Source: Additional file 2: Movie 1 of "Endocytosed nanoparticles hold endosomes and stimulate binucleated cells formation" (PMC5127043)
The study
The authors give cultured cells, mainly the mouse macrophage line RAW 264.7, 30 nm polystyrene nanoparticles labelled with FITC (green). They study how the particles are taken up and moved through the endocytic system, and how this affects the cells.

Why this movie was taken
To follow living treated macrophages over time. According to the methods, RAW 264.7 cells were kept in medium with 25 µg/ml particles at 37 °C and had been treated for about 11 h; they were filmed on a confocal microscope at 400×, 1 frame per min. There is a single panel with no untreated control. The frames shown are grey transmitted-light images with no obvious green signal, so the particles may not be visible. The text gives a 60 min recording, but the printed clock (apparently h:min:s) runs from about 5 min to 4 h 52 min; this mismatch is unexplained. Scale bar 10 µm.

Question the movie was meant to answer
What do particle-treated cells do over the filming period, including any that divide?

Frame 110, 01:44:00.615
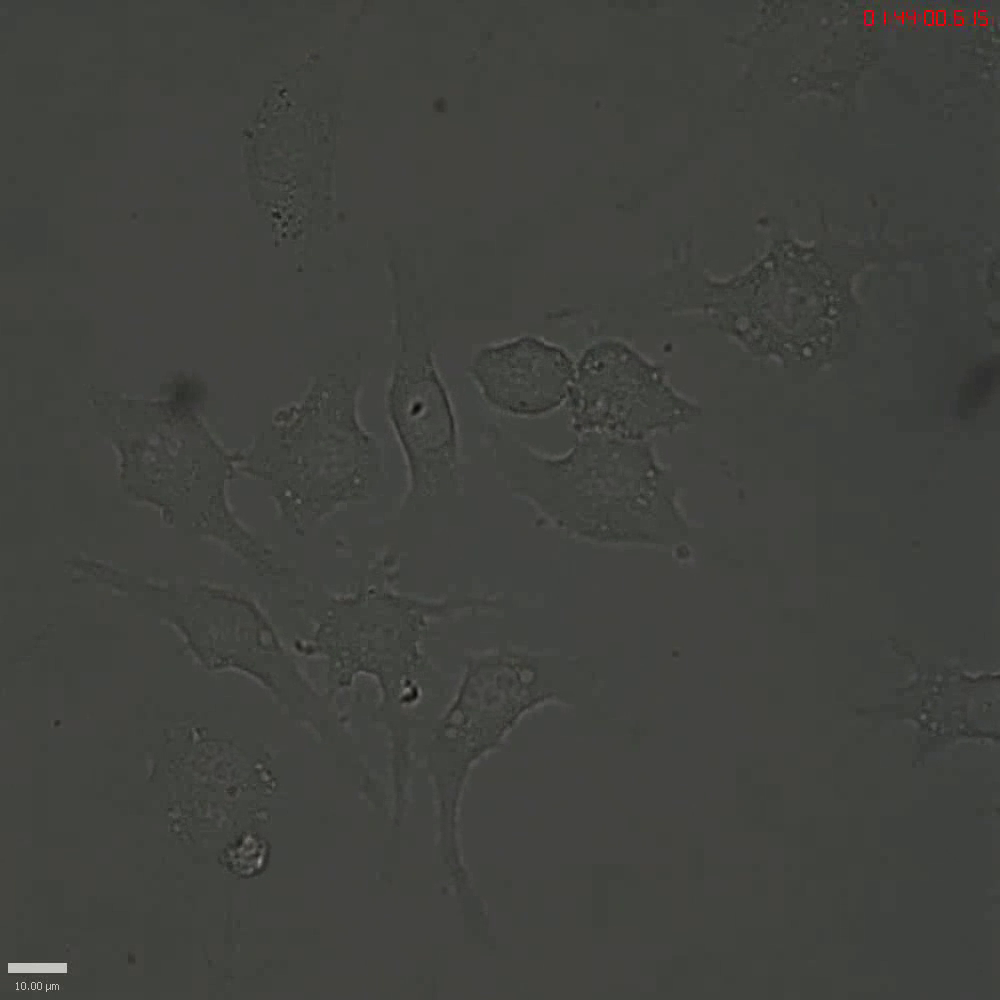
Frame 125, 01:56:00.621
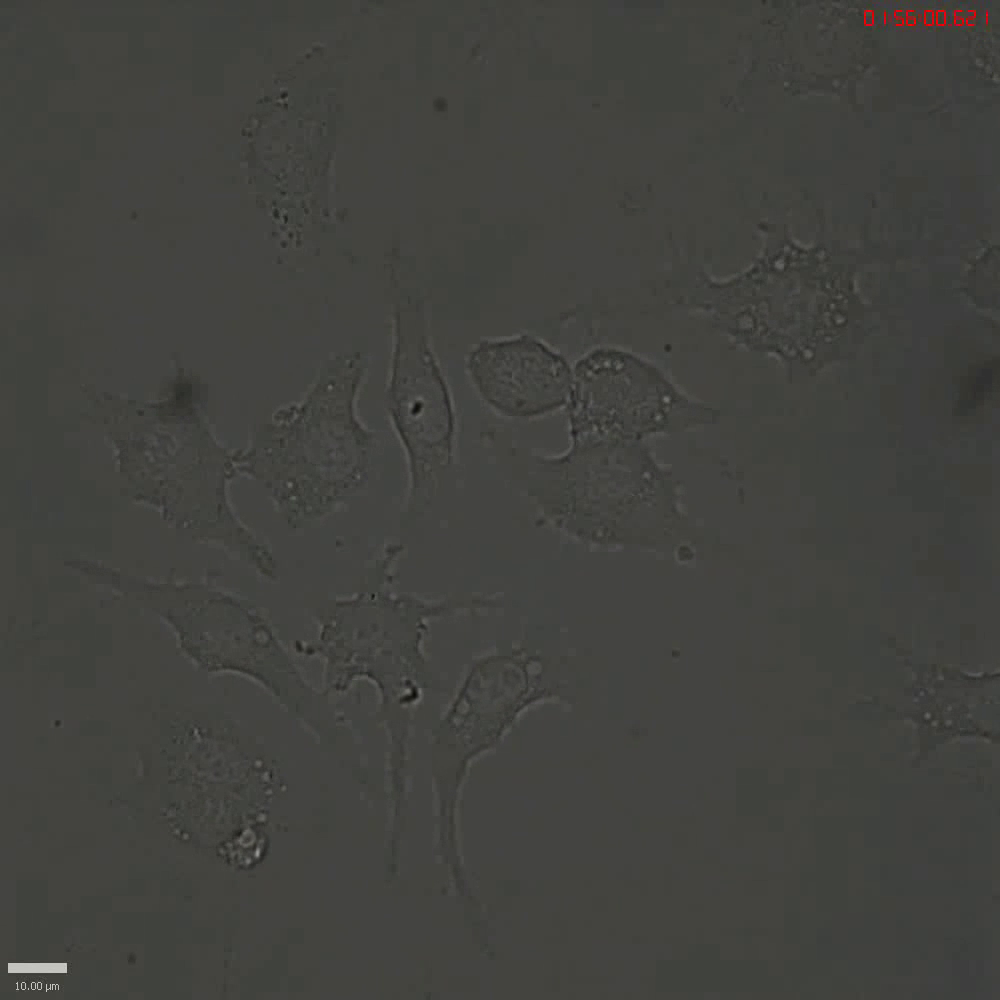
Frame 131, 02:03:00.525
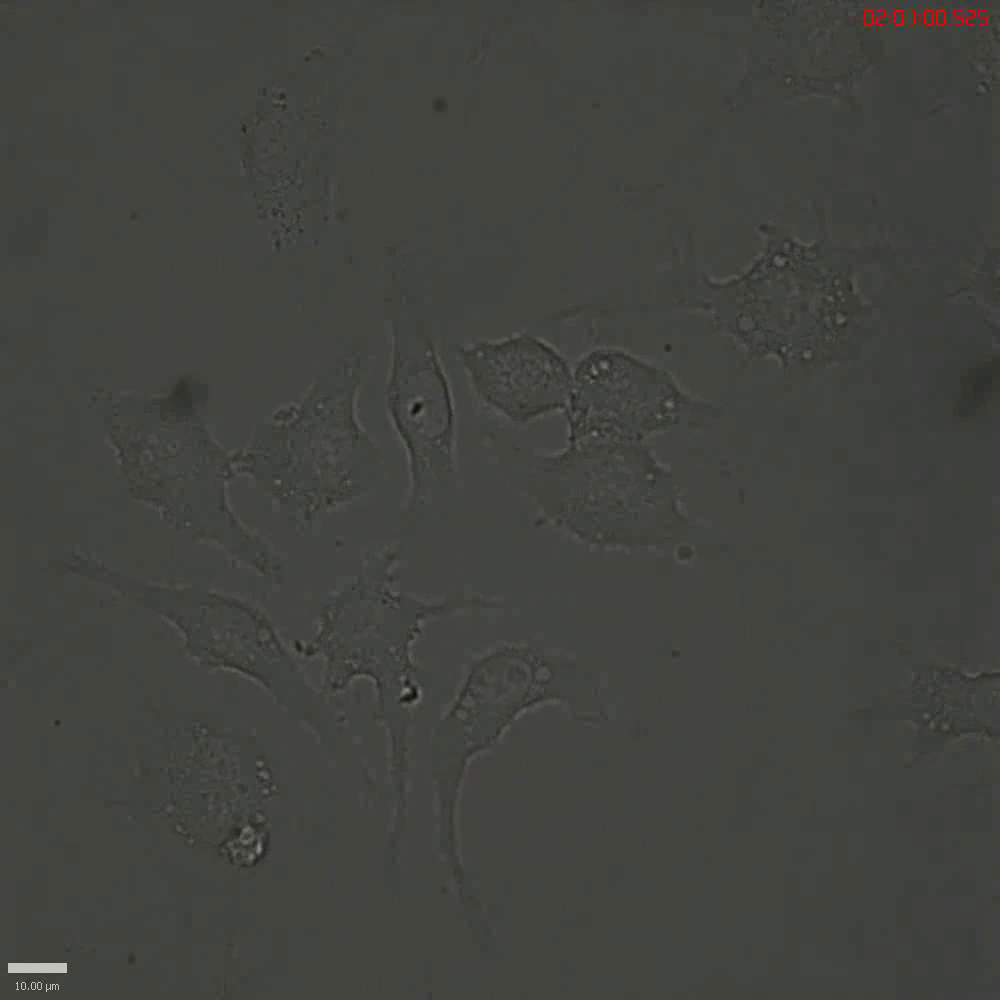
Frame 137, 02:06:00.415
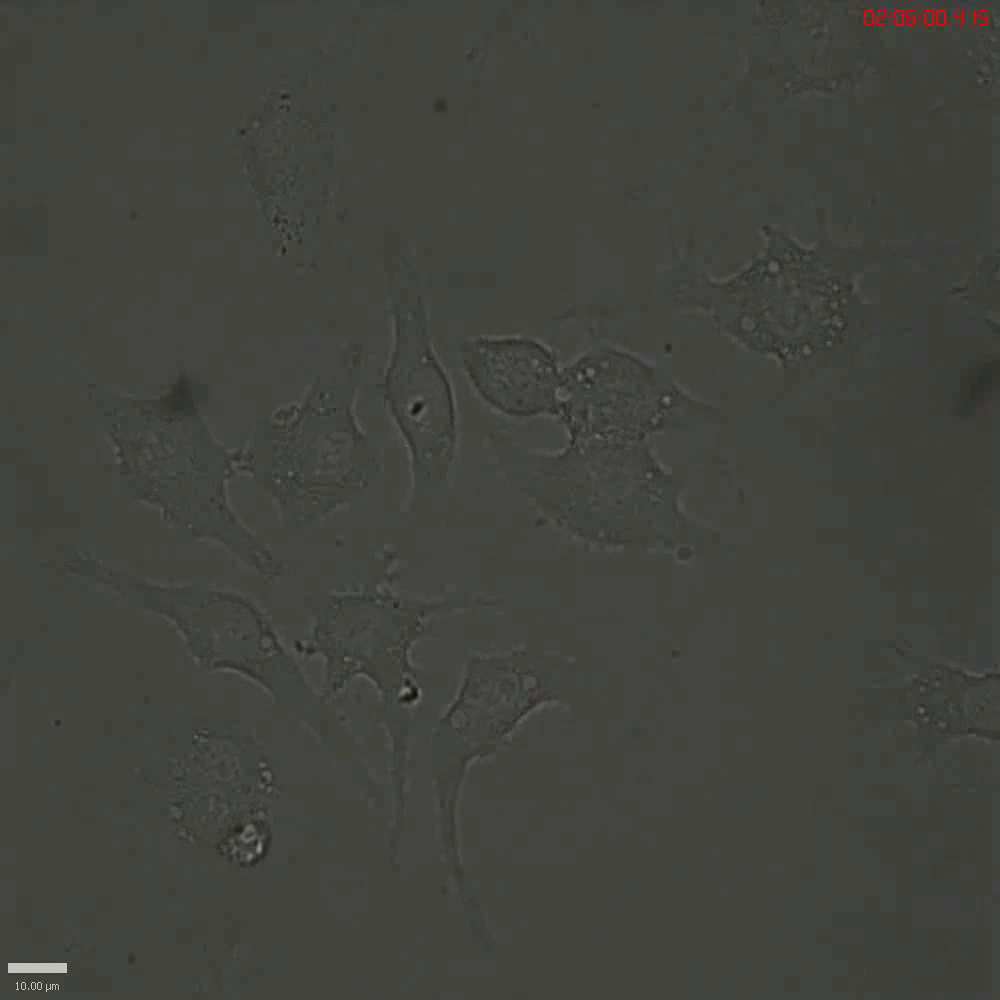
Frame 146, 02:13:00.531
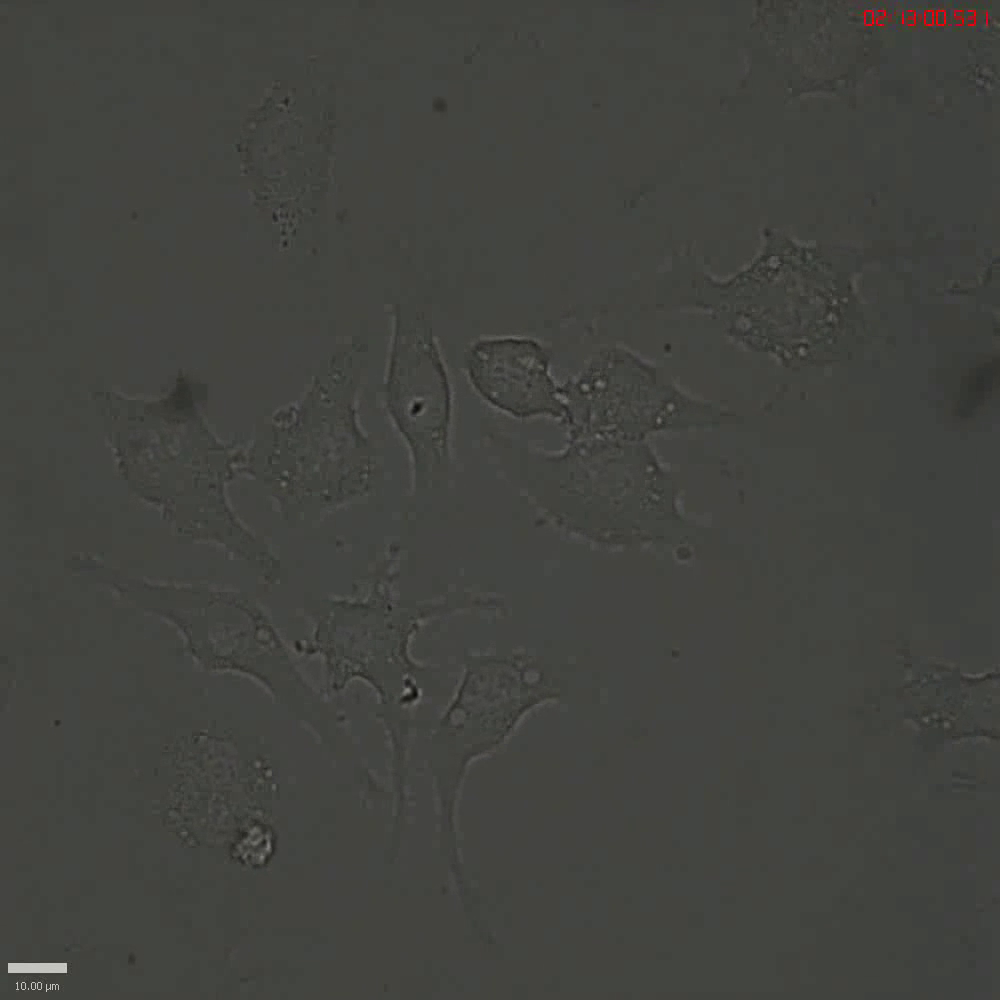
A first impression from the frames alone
Two daughters rejoin nearly three hours after cleavage. The frames show a rounded cell cleaving by about 01:31. Its two bodies keep separate outlines and a narrow neck until about 04:20, then share one upper margin, with a mottled nucleus-like zone on each side, until the end. Established knowledge: a furrow can regress if the intercellular bridge is never cut, leaving a binucleate cell, and endosome traffic and ESCRT proteins contribute to abscission. The unusual feature is the delay: both bodies had re-spread and remodelled for hours before merging. Inference: a cytoplasmic bridge stayed open and widened late, once cortical tension fell. Fusion of fully separated sisters, or tight overlap, could look similar.

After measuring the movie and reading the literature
Dividing macrophage's halves rejoin after three hours
In one of the three divisions whose outcome can be followed, a nanoparticle-treated macrophage pinches almost in two and, nearly three hours later, its halves become what looks like one cell with two nuclei; this is the event the source paper filmed as failed cell division.

No label, z-stack or untreated control exists for this movie, so the tests that would prove a reopened bridge (membrane, DNA, cytoplasmic tracer, midbody) cannot be run. What follows concerns one cell: 1 of 3 divisions with a followable outcome.

The observation itself is real. A rounded macrophage is cleaved at about frames 93-97, clock about 01:31. Its halves re-spread, keep separate outlines and acquire vacuoles. Between frames 280 and 297 the upper cleft fills, and a single margin then runs over both, with two mottled nucleus-like areas beneath. There is no drift, and codec refreshes do not fall on this event. The opening takes about 15 minutes, at about 04:13-04:27, nearly three hours after cleavage, as the first reader said.

The neck probably did not stay narrow until then. It measures 3-4 um at frames 150-170 and 7-8 um at 210-280, but on one fixed column while the neck was moving, and two neighbouring columns lost the margins. The early widening is therefore weak; the late opening is solid.

The likeliest cause is failed abscission. No gap is seen, a bright vacuole lies in the neck at frames 143-196, and the cleft fills from its tip. A left-hand vesicle seems to join a right-hand vacuole at frames 299-301, yet the areas do not add up (49 and 99, then 104 pixels). Dark oblique lines at the neck around frames 147-184 could be a closed boundary. Fusion of separated sisters, or overlap, is less likely but not excluded.

Elsewhere in the field, the upper-right cell divides and its daughters move apart, and the lower-left pair becomes one body within about 30 minutes. A fourth division is cut off by the frame.

The paper already presents this event. Figure 2B is a still of this pair, arrowed at the neck, and the text says cytokinesis failed before a binucleated cell formed. It counts 9.97% binucleated treated cells against 0.83% in controls and blames endosomal membrane held in large vesicles. It gives no delay, and describes a 60-minute recording although the clock runs almost five hours. Late retraction or regression into a binucleate cell is known elsewhere, and incomplete cytokinesis is known in macrophage-lineage cells.

What remains is the unreported timing and a vacuole in the neck, whose role is untested. The finding is true but ordinary: it is the movie's own headline.

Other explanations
(1) Fusion of fully separated sisters, about 0.15. For: macrophage-lineage cells can fuse; the sisters stay in contact; the dark oblique lines at the neck at f147-184 could be a closed boundary. Against: no visible gap, and opening spreads from the original neck. (2) Overlap or tight apposition, about 0.09. For: transmitted light has no depth; a third cell presses below the neck; vesicle areas do not sum as full coalescence would predict. Against: no internal boundary is visible after f297, and vacuoles of both sides lie mixed. (3) Focus, drift or codec artefact, about 0.01: no drift and no refresh at the opening. (4) A DNA bridge holding the neck open is a sub-cause of the best explanation and cannot be tested without a DNA label.

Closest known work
Nearest: PMC5127043 (opened), the same cell and the same event, without its timing. Left as new: only the delay, the pace of the opening, and a vacuole seen in the neck, in 1 cell. Next: PMC4751386 (opened, passages): mouse macrophage precursors given RANKL become binucleate 4C cells by incomplete cytokinesis in time-lapse; same lineage and outcome, other stimulus, delay not found in the passages read. PMC12217976 (opened, passages): states that a persistent abscission checkpoint can end in furrow regression and binucleate progeny, citing Steigemann 2009. PMC6721694 (opened, passages): cites older HeLa work in which an intercellular bridge retracts separated cells into a binucleate cell; very like this, other cell and cause. PMC6702736 (opened, passages): detached fibroblasts stay joined for hours and some become binucleate by furrow regression after re-adhesion. PMC5192180 (opened, passages): abscission failure to binucleate cells scored by time-lapse. PMC2669054 (opened, passages): myxofibrosarcoma cells multinucleate between telophase and cytokinesis, even at the end of constriction. PMC4936369 (opened, passages): a vacuolar bacterial microcolony in the cleavage furrow with binucleate outcome. PMC4910772 (opened, passages): long nanotubes in the contractile ring. PMC13047055 (opened, passages): daughter re-coalescence linked to chromosome bridges. PMC9539756 (opened, passages): multinucleate infected macrophages, discussed mainly as fusion.

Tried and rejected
Per-frame automatic neck width gave implausible 1-2 um values even where the cell was broad (it caught vacuole rims); discarded. A first kymograph edge tracker locked onto the neighbouring cell's margin; discarded. In the second, columns 558 and 566 lost margins before f285, and x=562 is a fixed column while the neck moves, so the early slow widening is held as weak. Vesicle areas did not sum across the supposed coalescence, so only the loss of a separate body is claimed. First crops cut off the pair and were redone (then 7). The idea that all divisions in the field fail was rejected.

